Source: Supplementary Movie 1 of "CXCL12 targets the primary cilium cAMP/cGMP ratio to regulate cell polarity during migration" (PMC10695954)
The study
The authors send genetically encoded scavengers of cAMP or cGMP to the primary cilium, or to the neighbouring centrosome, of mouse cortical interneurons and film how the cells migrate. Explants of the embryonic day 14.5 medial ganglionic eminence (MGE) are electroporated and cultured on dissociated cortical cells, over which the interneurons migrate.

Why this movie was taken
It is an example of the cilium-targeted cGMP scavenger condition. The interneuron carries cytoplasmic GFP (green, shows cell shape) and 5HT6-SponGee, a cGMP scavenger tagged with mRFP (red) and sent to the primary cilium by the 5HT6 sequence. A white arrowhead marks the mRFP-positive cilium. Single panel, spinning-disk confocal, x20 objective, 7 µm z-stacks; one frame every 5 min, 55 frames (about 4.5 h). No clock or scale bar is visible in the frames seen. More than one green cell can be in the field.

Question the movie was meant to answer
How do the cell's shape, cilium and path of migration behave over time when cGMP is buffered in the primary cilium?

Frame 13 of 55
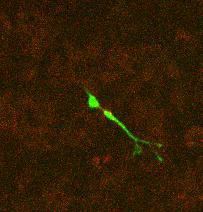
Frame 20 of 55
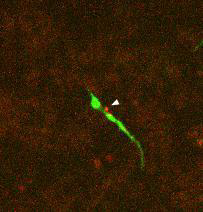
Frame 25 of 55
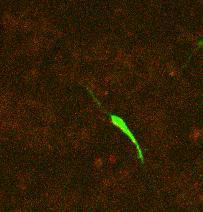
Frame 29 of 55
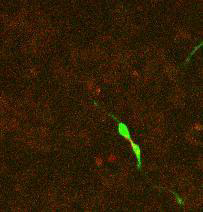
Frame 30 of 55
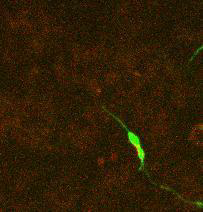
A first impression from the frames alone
The rear process is long-lived and active well before it becomes the new front. Frames: the trailing process repeatedly shows a terminal swelling (frames 16-24), and its tip stays roughly in place while the soma moves away in frames 21-24. It later thins and shortens (frames 25-29) but persists as a continuous strand in frame 30, then extends again from frame 31. Notes treat the rear swellings as minor and date the role exchange to about frame 32. Inference: the rear may have remained an adhesive, protrusion-competent second pole for more than an hour, so the reversal may have been latent through incomplete rear disassembly and not newly induced. After reversal, by contrast, the soma sheds its rear quickly (frames 43-49). A rear persistence score might predict reversal and be a sensitive target of cGMP buffering.

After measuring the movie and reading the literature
Rear process is kept, then becomes the front
In one filmed neuron, a thin rear extension that had swollen and moved at its tip well before the turn-back was not fully withdrawn, went quiet for about 40 minutes, and then regrew to become the new front.

First, what could not be tested: there is one reversing cell, no control movie, and no marker for actin, adhesion or microtubules. Whether a persistent rear causes or predicts reversal, or depends on ciliary cGMP, stays open.

A migrating interneuron normally pulls in its rear as the nucleus advances. In this cell (1 of 1 reversing) the rear was not cleared. A strand can be followed on one axis from about frame 13 to its promotion to front, with gaps at frames 24 and 29. Before that only a stub is seen, with a tip swelling in frame 2.

It was active early. A terminal swelling stood above the shaft in 8 of 11 frames between 14 and 24; the same measure finds the later, obvious growth cone in 12 of 13 frames. With the soma still, the tip moved out by about 8-11 px by frame 17 and came back; in frames 22-24 it moved out 13 px as the soma left the other way. Field drift is too small to explain this. That this is growth, and not a tip pulled by a neighbour, is inference.

Evidence also went against the first reader's account. Activity was not continuous: 0 of 8 swellings in frames 25-32, though slight thickening is visible in 28 and 32; the strand dimmed and its tip was drawn forward by some 24-36 px, with 10-20 px scatter. The structure was retained but protrusion restarted near frames 31-33. The old front was not shed at once either: a remnant lasted through frame 42 and collapsed at 43-44.

The red cilium lay on the rear flank at frames 32-34, as regrowth began, then on the old-front side in 37-42 and in the new front at 43-44. Induction at about frame 32 on a passive remnant therefore remains a serious rival (0.32 against 0.55).

Comparison is thin. The neighbouring cell had almost no rear and did not reverse. The Movie 2 cell gained an ambiguous rear stub without reversing, and a control cell in Fig. 1E has a rear process; both speak mildly against rear presence as a sufficient predictor.

The source reports reversal through new soma/swelling branches, not reuse of an old rear, in the text, Figure 1 and supplements that I read; Figures 2-7 were not opened. Trailing processes and reversals of MGE cells are known. What is left is a modest single-cell case of a rear process reused as front.

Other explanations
1) Reversal newly induced near frame 31-33 on a passive remnant (0.32). For: 0 of 8 swellings in 25-32, dim retreating tip, cilium on the rear flank at 32-34. Against: earlier tip extension at 14-17 and 22-24; this does not prove that the early activity mattered later.
2) A new soma branch, on the same line, replaces the old rear (0.08). For: strand gaps at 24 and 29; the paper's mechanism. Against: strand seen on the same axis in frames 25-31.
3) Retraction fibre with beads, or a tip pulled by a moving neighbouring cell (0.05 for the whole sequence). For: faint strand, red specks near the tip in 23-28, landmarks move up to 5 px. Against: outward shifts of 8-13 px and later front behaviour.
4) A cGMP-scavenger effect on rear disassembly: cannot be judged. A control cell in Fig. 1E also has a short rear process at 2 h.

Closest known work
Nearest opened: PMC10695954 (source): same reversal, explained by new soma/swelling branches. Left as new: in this one cell the future front is a rear process that was already there, with earlier swelling and a quiet gap.
PMC11412908 (opened by keyword): control MGE cells show frequent, very short polarity reversals; PAK3-ca cells long ones; rear not followed in passages read.
PMC4522564 (opened by keyword): thin trailing processes, bipolar back-and-forth movement, reversals; no single rear followed through reversal in passages read.
PMC7642122 (opened by keyword): cilium and centrosome enter the trailing process on JNK inhibition; no reuse as front in passages read.
PMC1950908 (opened by keyword): interneurons turn back; the trailing process is retracted during nuclear movement.
PMC3236753 (opened by keyword): multidirectional migration; no hit on the rear.
PMC6724882 (not available). Luccardini 2013 and Martini 2009 not opened, so an earlier description is possible.

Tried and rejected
Geodesic tip finder failed at faint gaps and was replaced by the axis kymograph. Field drift as the cause of tip motion: rejected. Repeated frames: rejected. Rear regrowth leading the cilium by 50 min: withdrawn, because the red signal is on the rear flank at frames 32-34. Movie 2 as a negative control: not usable. Second cell: compatible, but n = 1, mRFP status unclear. Rear persistence as a predictor of reversal: not testable; 1 reversing cell with a rear, 1 non-reversing cell without, 1 ambiguous non-reversing cell with a rear stub, and a control still with a rear.

